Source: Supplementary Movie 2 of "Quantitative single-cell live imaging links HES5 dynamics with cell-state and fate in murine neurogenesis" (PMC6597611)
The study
The authors culture transverse slices of E10.5 mouse spinal cord and follow single cells by confocal imaging. They ask how the level of HES5, a transcriptional repressor downstream of Notch, varies over time in neural progenitors and their progeny within the tissue.

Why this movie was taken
It follows one example cell in an untreated slice (Venus::HES5 Sox1Cre:ERT2 R26R-H2B::mCherry). Yellow is Venus fused to endogenous HES5. Magenta is H2B::mCherry, marking nuclei in a mosaic subset of Sox1-lineage cells after low-dose tamoxifen. A small pale spot in the image probably marks the tracked cell; the text does not say so. The dashed line is the approximate position of the ventricle. The graph at right plots normalised Venus::HES5 intensity (0.5 to 1.5) against time in hours; a vertical line on it appears to show the current time. Images every 15 min for 14.25 h; clock in hours at lower right. No scale bar.

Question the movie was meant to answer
How do the tracked cell's HES5 signal, position and behaviour change over time?

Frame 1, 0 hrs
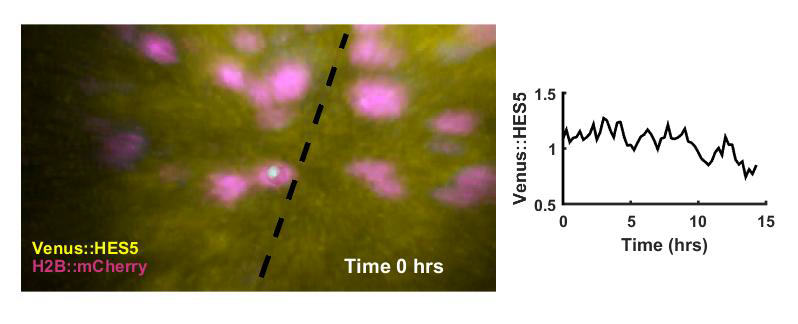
The neural progenitors of the E10.5 spinal cord form a pseudostratified epithelium around the ventricle. Each normally spans the wall, and its nucleus moves with the cell cycle, dividing at the ventricular surface and replicating DNA further out. From other work, Notch ligands on neighbouring cells switch on HES5, which represses proneural genes and its own gene. With short-lived mRNA and protein, this feedback can make HES5 fluctuate. As cells differentiate, they lose HES5 and move laterally into the mantle. The experiment asks how these events unfold in one cell.

At 0 h progenitors on both sides of the ventricle express HES5: Venus is widespread around the midline and fades toward the lateral tissue on one side, as expected where the progenitor zone gives way to differentiating cells, although uneven illumination or depth could contribute. H2B::mCherry picks out scattered nuclei, so one cell can be followed in a crowd where the Venus signal hardly resolves individuals. The probable tracked nucleus, carrying the pale spot, lies beside the ventricle with another labelled nucleus just lateral to it. Its HES5 starts near 1.1 on the plotted trace, so position and level both fit a progenitor. An apical nucleus could be near mitosis or newly divided, but this frame shows no division.

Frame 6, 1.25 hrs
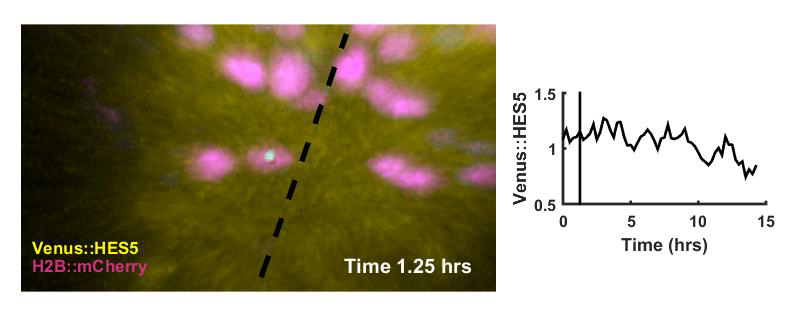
The tracked cell remains an apical progenitor with HES5 roughly steady. Its nucleus stays close to the ventricle, becoming slightly more elongated along the apicobasal axis, and it neither rounds up nor divides. A small retreat from the dashed line is shared with its lateral neighbour, so slice drift could explain it; directed basal migration is not yet shown. HES5 hovers near 1.1, with wobbles too small to separate from measurement noise, although autorepression with rapid turnover could produce fluctuations on this timescale. This fits Notch signalling still holding the cell undifferentiated.

Other labelled nuclei are more mobile. Across the ventricle, a large, bright nucleus approaches the apical surface over the first 45 min, as in interkinetic nuclear migration before mitosis. By 1 h two nuclei lie there, one at the ventricle and one just lateral. This may be a division, but other labelled nuclei were already close by and no mitotic figure is resolved, so regrouping or depth changes are equally possible.

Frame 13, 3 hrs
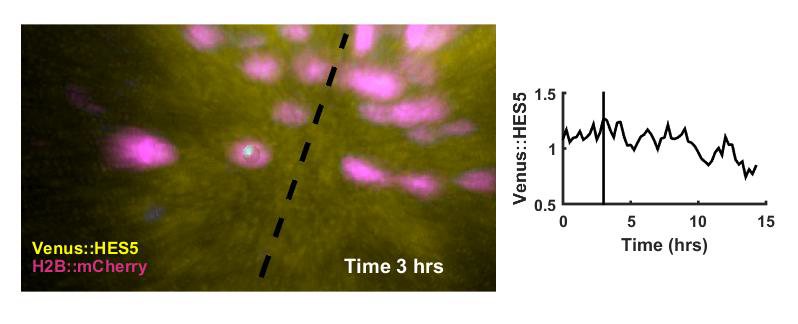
The tracked progenitor's nucleus now moves away from the ventricle, mostly between 1.75 and 2.25 h, and then holds its new position at well over one and a half times its earlier distance. Its lateral neighbour goes much further and faster, stretching along the apicobasal axis. The gap between them widens while an outer nucleus on the opposite side barely moves, so the uniform drift suggested earlier cannot explain both movements. Basal nuclear migration is the likelier reading. The neighbour is probably in G1 or leaving the progenitor zone, which its nuclear marker cannot distinguish.

The tracked nucleus becomes rounder without dividing, probably through changing confinement or tilt. Its HES5 rises unevenly, dipping near 2.5 h before reaching about 1.25, near the trace's maximum. Early basal movement therefore does not require HES5 loss. The rise could reflect renewed Notch input or a feedback-driven pulse, though noise remains possible.

Further along on the tracked cell's side, a large nucleus rounds up beside the ventricle by 1.75 h and is gone at 2 h, leaving only a faint nucleus that was already beneath it. This could be an apical mitosis whose daughters leave the focal plane, but none are seen. Across the ventricle, one overlapping profile resolves into two as the inner nucleus moves apically, consistent with interkinetic migration.

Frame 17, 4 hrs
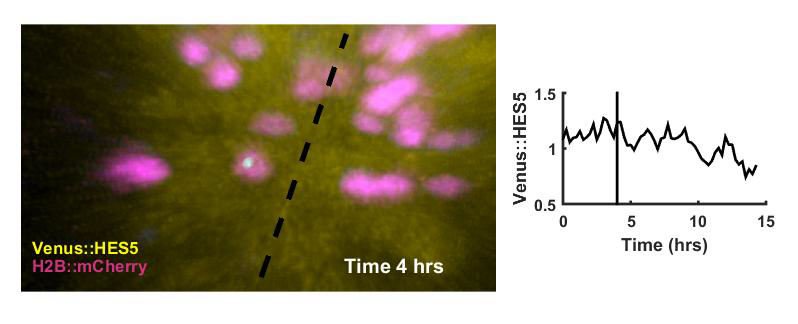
The tracked progenitor's nucleus shuttles rather than committing to basal migration. It moves back toward the ventricle, closing nearly half its distance by 3.5 h, then retreats to about its starting distance by 4 h. Its far-lateral neighbour shows no matching excursion, so slice drift alone cannot explain this, and the earlier outward movement need not mark the start of sustained migration. Crowding neighbours may be pushing the nucleus, although tilt or depth changes could contribute. It does not divide.

HES5 dips to about 1.1 near 3.75 h and recovers to nearly 1.25, so the cell remains in a high-HES5, progenitor-like state. Rapid protein turnover with autorepression could produce such a swing, but one brief dip does not establish an oscillation.

Across the ventricle, two outer nuclei of a row of three move apically, late in the interval, and crowd behind an almost stationary inner nucleus. This fits interkinetic migration, with apical space perhaps limiting the leader; no division is resolved there.

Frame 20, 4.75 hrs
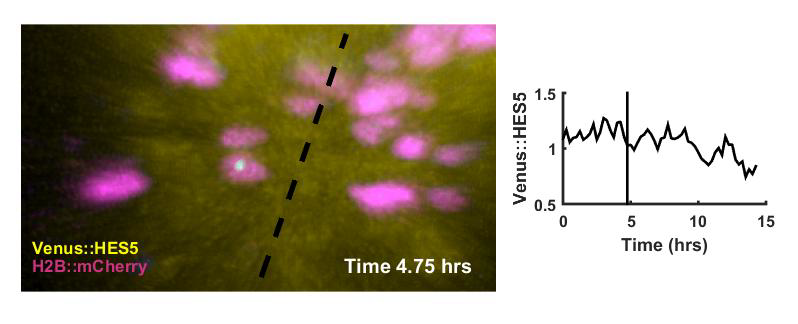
The tracked progenitor's nucleus repeats its shuttle. It moves toward the ventricle by 4.25 h, stays there through 4.5 h, then retreats in one 15 min step to slightly beyond its 4 h position, elongating without a resolved division. A smaller labelled nucleus moves basally more steadily and ends alongside it. Their different timing argues against drift as the whole explanation, although several nuclei on both sides shift together along the ventricle. Crowding or cytoskeletal forces probably contribute.

HES5 stays near 1.23 until about 4.25 h, then falls to roughly 1.05. The fall seems to begin while the nucleus is still apical, so basal displacement is unlikely to trigger it. Reduced synthesis and rapid turnover could produce this drop, given the roughly 80–90 min half-life reported for HES5, though depth or noise could contribute. It does not yet show differentiation.

Further along the ventricle, a blurred apical profile resolves into two. Division there is possible, but separation of overlapping nuclei is equally plausible.

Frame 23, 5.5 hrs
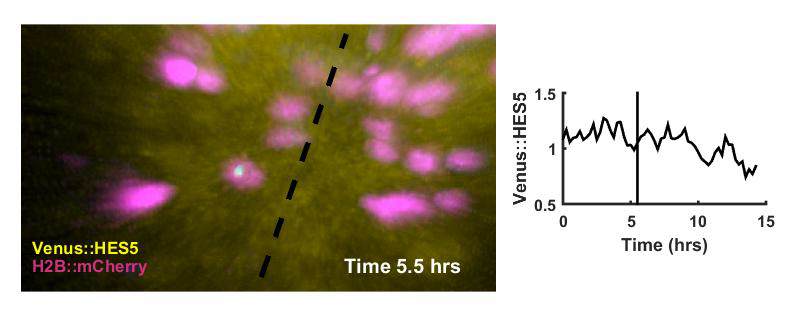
The tracked progenitor's nucleus has not begun a sustained move. It makes a small apical excursion at 5.25 h and returns by 5.5 h to nearly its earlier distance from the ventricle, becoming rounder without dividing. HES5 reaches about 1.0 near 5.25 h, then recovers slightly, so the earlier fall has not continued into steady loss. Renewed Notch input, or relief from autorepression as protein declines, could allow this recovery; noise could too.

The smaller neighbour beside it reverses its basal movement and travels steadily toward the ventricle, fastest after 5 h. The far-lateral nucleus also advances apically, mostly after 5.25 h, which weakens the suggestion that it was leaving the progenitor zone. Apical return in G2 could explain either movement, although the marker gives no cell-cycle phase and crowding could contribute.

Across the ventricle, a bright merged profile separates along the apicobasal axis as its outer nucleus moves basally. Two nuclei closer to the tracked cell's level line up along the ventricle, but both were already distinguishable, so neither change establishes a division.

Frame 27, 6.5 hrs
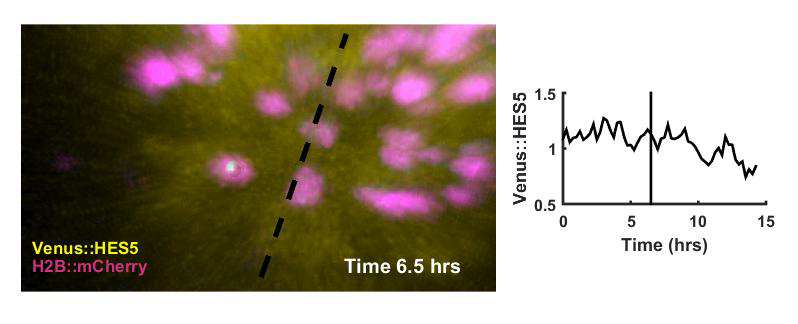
The tracked progenitor holds its place while its far-lateral neighbour makes a full apical run past it. That neighbour's elongated nucleus moves steadily apically, overlaps the tracked one at 6 h, reaches the ventricle by 6.25 h and is rounder there by 6.5 h. This is strong evidence for interkinetic migration, probably G2 entry to the apical surface before mitosis, though no chromosome separation is seen. It corrects my earlier suggestion that this cell might be leaving the progenitor zone. The smaller neighbour also ends at the approximate ventricular line, without a resolved division.

The tracked nucleus shifts slightly apically as the neighbour arrives, then ends somewhat more basal than at 5.5 h. Passing nuclei displacing it would explain this, as would tilt or overlap blurring its outline.

Its HES5 climbs from about 1.05 to nearly 1.2 near 6.25 h, then begins to dip. The earlier fall was therefore reversible: the cell has not begun lasting HES5 loss, and repeated rises and falls fit noisy autorepression, though not yet a proven rhythm.

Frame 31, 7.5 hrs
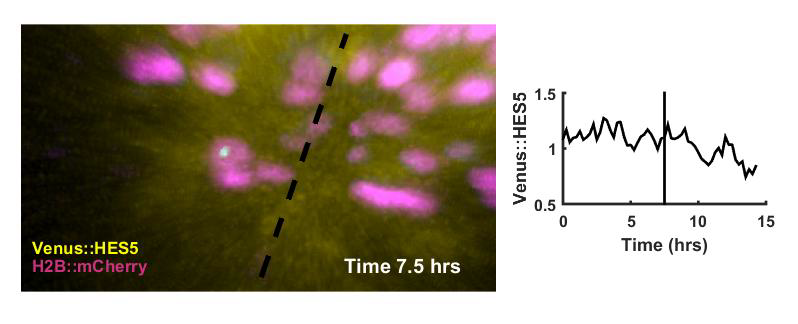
The lateral neighbour that ran to the ventricle now divides, completing the sequence expected of interkinetic migration. Its rounded nucleus is replaced at 6.75 h by two smaller ones, which the quick split and reduced size make the clearest division so far, even without resolved chromosomes. Both daughters then move basally, one reaching the tracked nucleus by 7 h while the other trails, as in early G1. This alone says nothing about their fate.

The smaller neighbour that also reached the ventricle probably divides in the same interval. Its nucleus condenses into a compact bar along the ventricular line at 6.75 h, then gives way to fainter patches that settle by 7.5 h into two small nuclei, one at the line and one just basal. Across the ventricle, another nucleus runs apically from a cluster, is round by 7.25 h and is replaced at 7.5 h by two small profiles separated along the ventricle, a further probable division. Several neighbours thus complete the cycle while the tracked cell does not.

The tracked progenitor's nucleus shifts slightly basally and along the ventricle, mostly as the first daughter arrives, so crowding probably displaces it. Its HES5 dips to about 1.0 near 7 h and recovers to about 1.1, another reversible fall that fits fluctuating synthesis with rapid turnover, although overlapping nuclei or noise could contribute.

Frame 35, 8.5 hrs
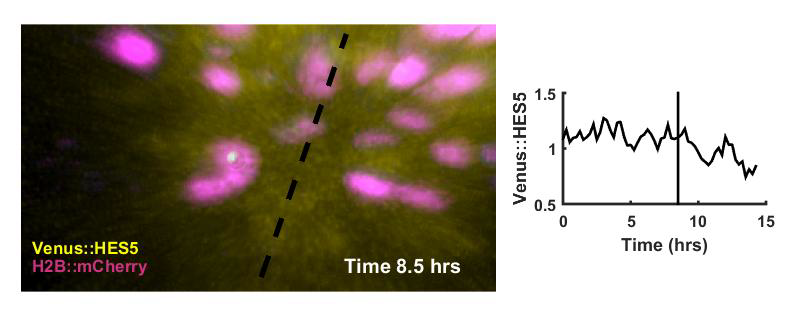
The two daughters of the earlier division continue basally, as expected in early G1, while the tracked progenitor stays behind. The leading daughter, beside the tracked nucleus at 7.5 h, slides past it and lies clearly more basal by 8.5 h, moving fastest after 8 h. The trailing daughter reaches the tracked nucleus's apical flank by 8 h and is pressed against it at 8.5 h. The tracked nucleus meanwhile shifts slightly apically, opposite to both, so drift cannot explain their passage; crowding may displace it. It shows no division.

Its HES5 peaks briefly near 1.2 at 7.75 h, then settles around 1.1. The recovery from the 7 h dip therefore held, and the cell remains progenitor-like, although so short a peak could be noise or signal from overlapping neighbours.

Across the ventricle, two small profiles, including probable daughters of the second division, retreat basally, though crowding blurs their identities. A long, bright profile separates along the apicobasal axis, more likely overlapping nuclei parting than a division away from the ventricle.

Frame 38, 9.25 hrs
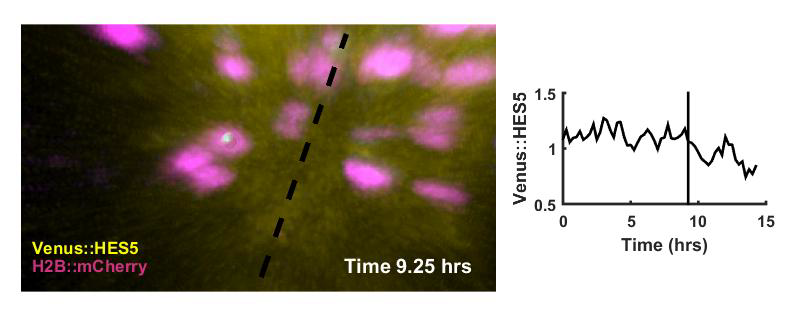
The earlier division's daughters clear the tracked progenitor, which again does not divide. The trailing daughter leaves its apical flank, overlaps its sister at 9 h, and by 9.25 h one daughter lies clearly more basal than the tracked nucleus while the other sits alongside. Their overlap hides whether the follower overtook its sister, but its rapid basal movement still fits early G1. The tracked nucleus settles slightly more basally; a shared shift along the ventricle accounts for much of its other movement.

Its HES5 rises to nearly 1.2 at 9 h, then drops to about 1.05 within 15 min. With an 80–90 min half-life, decay alone could barely produce this even if synthesis stopped, so loss of overlapping neighbour signal or noise probably contributes. It remains within its earlier range.

Across the ventricle, the long pair parts as its outer nucleus moves basally, supporting overlap rather than division there. Two other nuclei move oppositely and align, showing that migration is not synchronised.

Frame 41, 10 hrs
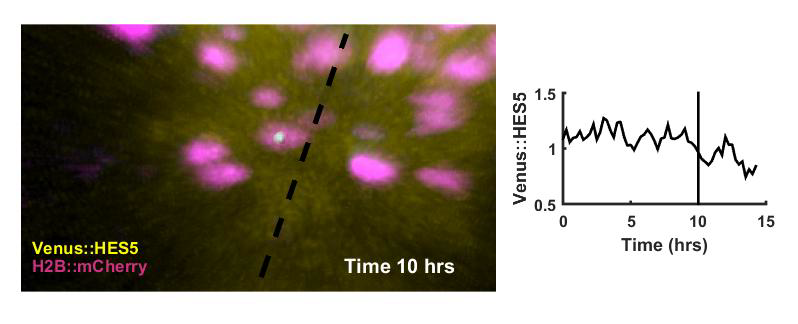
The tracked progenitor now begins its clearest run toward the ventricle, probably the G2 apical migration that precedes mitosis. Its nucleus creeps apically at first, then covers most of the distance after 9.75 h, stretching along the apicobasal axis until its leading tip nearly meets the ventricular line. The two daughters basal to it shift only slightly, so a gap opens and drift cannot explain the run. Unlike the earlier small shuttles, this movement is large and directed; in zebrafish retina, too, progenitor nuclei wander randomly except for a rapid apical run just before mitosis [PMC2791877]. The nucleus has neither rounded up nor divided.

HES5 eases from about 1.05 to 0.95, just below its earlier troughs. Reduced synthesis with its reported half-life could easily account for this, although noise or depth could too; it does not yet show differentiation.

Ahead of the tracked nucleus, a two-lobed apical profile resolves into two small nuclei, probably the daughters of the smaller neighbour that appeared to divide by 7.5 h and have stayed near the ventricle since. After 9.75 h one moves basally while the fainter one shifts to the ventricular line. Sister nuclei therefore seem to leave the surface at different times, and their parting may free apical space for the tracked cell.

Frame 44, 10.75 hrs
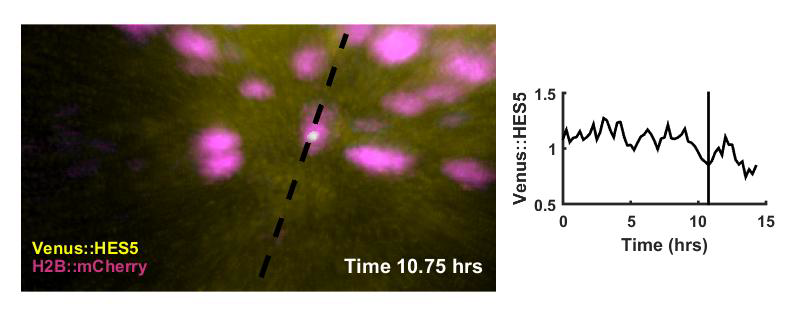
The tracked progenitor completes its run to the ventricle, supporting probable G2 apical migration. Its nucleus reaches the ventricular line by 10.5 h and then stops. It forms a compact bar perpendicular to the line, perhaps a metaphase plate, and by 10.75 h lengthens along the ventricle instead. Early anaphase could do this, but a faint nucleus that was already beside it merges with its outline, so division remains unproven. The two more basal daughters make no comparable move; they merely draw level.

HES5 falls from about 0.95 to 0.85, the lowest so far, slowly enough for reduced synthesis and ordinary turnover. Condensed chromatin could lower transcription if mitosis has begun, but the decline preceded arrival. Dilution of signal through rounding or noise may contribute, and differentiation is not shown.

Further along the ventricle, a blurred apical profile splits into two, possibly another division or overlapping nuclei parting. Across it, the inner nucleus of an overlapping pair moves apically, fastest after 10.5 h.

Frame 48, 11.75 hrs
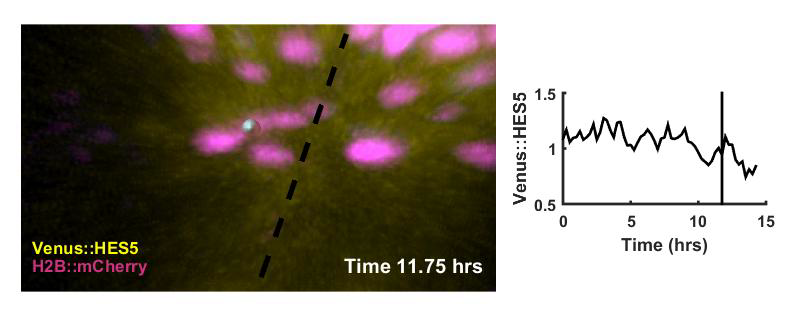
The tracked progenitor very probably divides, completing the apical run that began before 10 h. By 11 h its compact nucleus has given way to two profiles, the marked one just basal and another at the ventricular line, while the faint neighbour remains separately visible. Going from two profiles to three favours mitosis over overlapping nuclei parting, although chromosomes are unresolved.

The marker, now apparently following one daughter, moves steadily basally and fastest after 11.25 h, as expected in early G1. The probable sister lags, forming a long profile behind it by 11.75 h. Merged outlines and weak H2B beneath the marker make the exact boundary between daughters uncertain. Meanwhile one of the two older daughters moves apically after 11.5 h, so opposing traffic rules out drift.

HES5 recovers from about 0.85 to 1.0, then dips slightly. Resumed transcription and nuclear re-import after mitosis could explain this, as could neighbour signal. Division has therefore not immediately extinguished HES5, but fate remains open.

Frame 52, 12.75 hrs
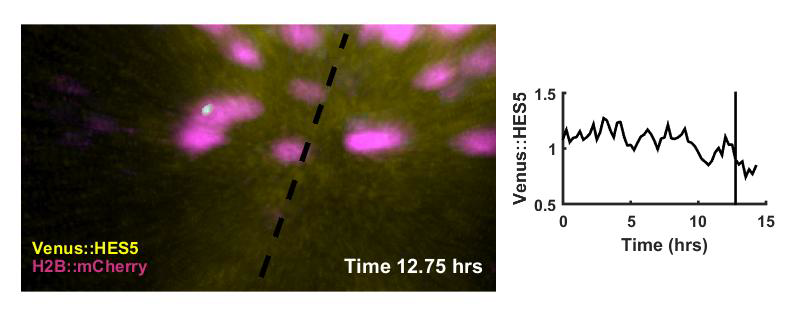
The tracked daughter keeps moving away from the ventricle, as expected in G1 after the probable division. It draws level with the brighter older daughter, which moves much less, and their nuclei press together. The probable sister follows: its apical end pulls back sharply by 12 h, leaving the faint neighbour clearly separate at the ventricle. It then trails the marked daughter within one curved H2B profile, so their boundary remains unresolved.

The daughter's HES5 reaches about 1.1 at 12 h, eases, then falls to roughly 0.9 by 12.75 h. The post-mitotic recovery was therefore brief. With the reported half-life, the final step would require synthesis almost to stop, so noise or mixing with neighbouring signal probably contributes. Basal position with lower HES5 could precede differentiation, but early G1 gives the same movement.

The other older daughter continues to the ventricular line without dividing. If correctly identified, returning about six hours after birth seems early for G2, so crowding may be displacing it.

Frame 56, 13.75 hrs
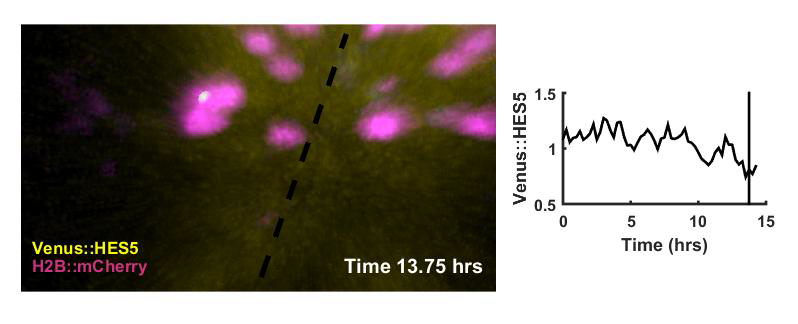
The tracked daughter's HES5 sinks to a new low while its basal migration slows. HES5 slips from about 0.9 to 0.75 at 13.5 h, below the trough around mitosis, then recovers slightly to 0.8. The step before that minimum is a little steeper than decay alone allows, so noise contributes. Since mitosis HES5 has now risen from 0.85 to 1.1 and fallen to 0.75 within about 2.75 h, a deeper swing than any before the division. In this tissue HES5 oscillations have periods of roughly 2–6 h, and they become commoner and larger as cells enter differentiation [PMC8144840]. One swing fits such a change but cannot prove it.

Bleaching is a weaker explanation for the whole fall: at 12 h the trace was back at its starting level although Venus around the midline had already dimmed by over a third, so the trace does not simply follow tissue dimming. H2B in the daughters brightens meanwhile, which argues against simple loss of focus, though crowded nuclei could add to it.

The daughter moves mainly along the ventricle together with other nuclei, so little of its motion need be its own. Its probable sister becomes more compact beside it. The faint apical neighbour leaves the ventricle abruptly after 13 h, then settles. The older daughter retreats slightly from the line without dividing, favouring displacement by crowding over G2.

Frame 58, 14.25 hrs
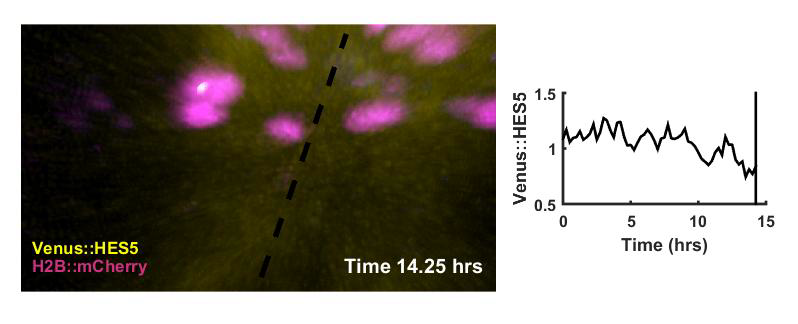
The tracked daughter ends the recording at its most basal position yet, but still in the outer part of the HES5-expressing zone, with HES5 reduced rather than switched off. Its HES5 dips to about 0.77 at 14 h, then recovers to nearly 0.85. The decline has at least paused; renewed Notch input or easing autorepression could explain this, but a rise this small could be noise. The level remains about a quarter below its starting value of 1.1, which could be an early step toward differentiation, the low phase of a fluctuation or, less easily, bleaching.

Its nucleus gains little further distance from the ventricle and stays pressed against its neighbours, so basal migration has slowed almost to a halt without a departure toward the mantle. Venus in the surrounding tissue is still roughly two-thirds of its midline level. The older daughter stays by the ventricle without dividing, further favouring displacement by crowding.

Across the ventricle, the outer elongated profile parts by 14 h as one nucleus advances apically, and another appears to catch up by 14.25 h. This fits interkinetic migration rather than division. The tissue remains active, but three hours after the probable mitosis this daughter's fate is still undecided.

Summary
In this neuroepithelium, progenitor nuclei travel between the ventricle, where they divide, and more basal positions. Notch signalling is known to sustain HES5, which represses neurogenic genes and itself; with rapid turnover, its level can fluctuate.

The tracked progenitor starts beside the ventricle with HES5 near 1.1. Until about 9 h its nucleus shuttles over short distances, while HES5 varies reversibly between roughly 1.0 and 1.25. Its lateral neighbour moves basally, returns apically between about 5 and 6.25 h, and very probably divides by 6.75 h; a smaller neighbour probably divides at the ventricle by 7.5 h. The lateral neighbour's daughters move basally past the tracked nucleus.

The tracked nucleus then runs apically, mostly after 9.75 h, reaches the ventricle by 10.5 h and probably divides by 11 h, with HES5 down to about 0.85. The marked daughter moves basally. Its HES5 recovers to 1.1 at 12 h, falls to 0.75 at 13.5 h and ends near 0.85. It ends at its most basal position, still within the HES5-expressing zone, its fate unresolved.

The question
The movie answers partly. Position is clearest: the nucleus lies apically at 0 h, more basally at 4.75 and 8.5 h, at the ventricle at 10.75 h, and basally again as a presumed daughter at 14.25 h. Division near 11 h is probable, because chromosomes are unresolved and a faint neighbour overlaps it. The authors' legend describes this cell as passing from noisy to oscillatory HES5, coupled to division and migration from the ventricle. The trace fits this: small irregular wobbles before, then one deeper swing of about 2.75 h from trough to trough. One swing cannot establish periodicity, and the recording shows no differentiation. Venus around the midline dims by over half in 14.25 h, but the trace was still at its starting level at 12 h, so it appears largely corrected for tissue dimming; the same protocol in later work normalises each cell to the whole tissue for this reason [PMC8144840]. Incomplete correction or depth change could still contribute.

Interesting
1. HES5 falls during the apical run, reaches a trough around probable mitosis, rebounds and falls further. Division may reset HES5 or start a larger oscillation. In related work, HES5 oscillations become commoner and larger as cells enter differentiation [PMC8144840]. Confidence is low: one division, with possible rounding effects. Align many divisions using a cell-cycle reporter and a constitutive nuclear fluorescent control, and follow daughters for several periods.

2. At 4.75 h the lateral neighbour's nucleus sits where surrounding Venus is about half its midline level, yet it returns and divides. Lateral position may therefore not mean commitment to differentiation. Confidence is moderate for the return, low for its HES5, since illumination and depth vary. Measure HES5 within such nuclei in 3D and follow their progeny with neuronal markers.

3. An older daughter returns to the ventricle about six hours after birth without dividing, while the tracked progenitor shuttles and shifts as neighbours pass. Crowding may move nuclei independently of cell-cycle phase; in zebrafish retina, nuclear movement is largely random outside the premitotic run [PMC2791877]. Confidence is low to moderate, because identities blur during overlap. Combine membrane and cell-cycle reporters, then alter crowding or actomyosin contractility locally.

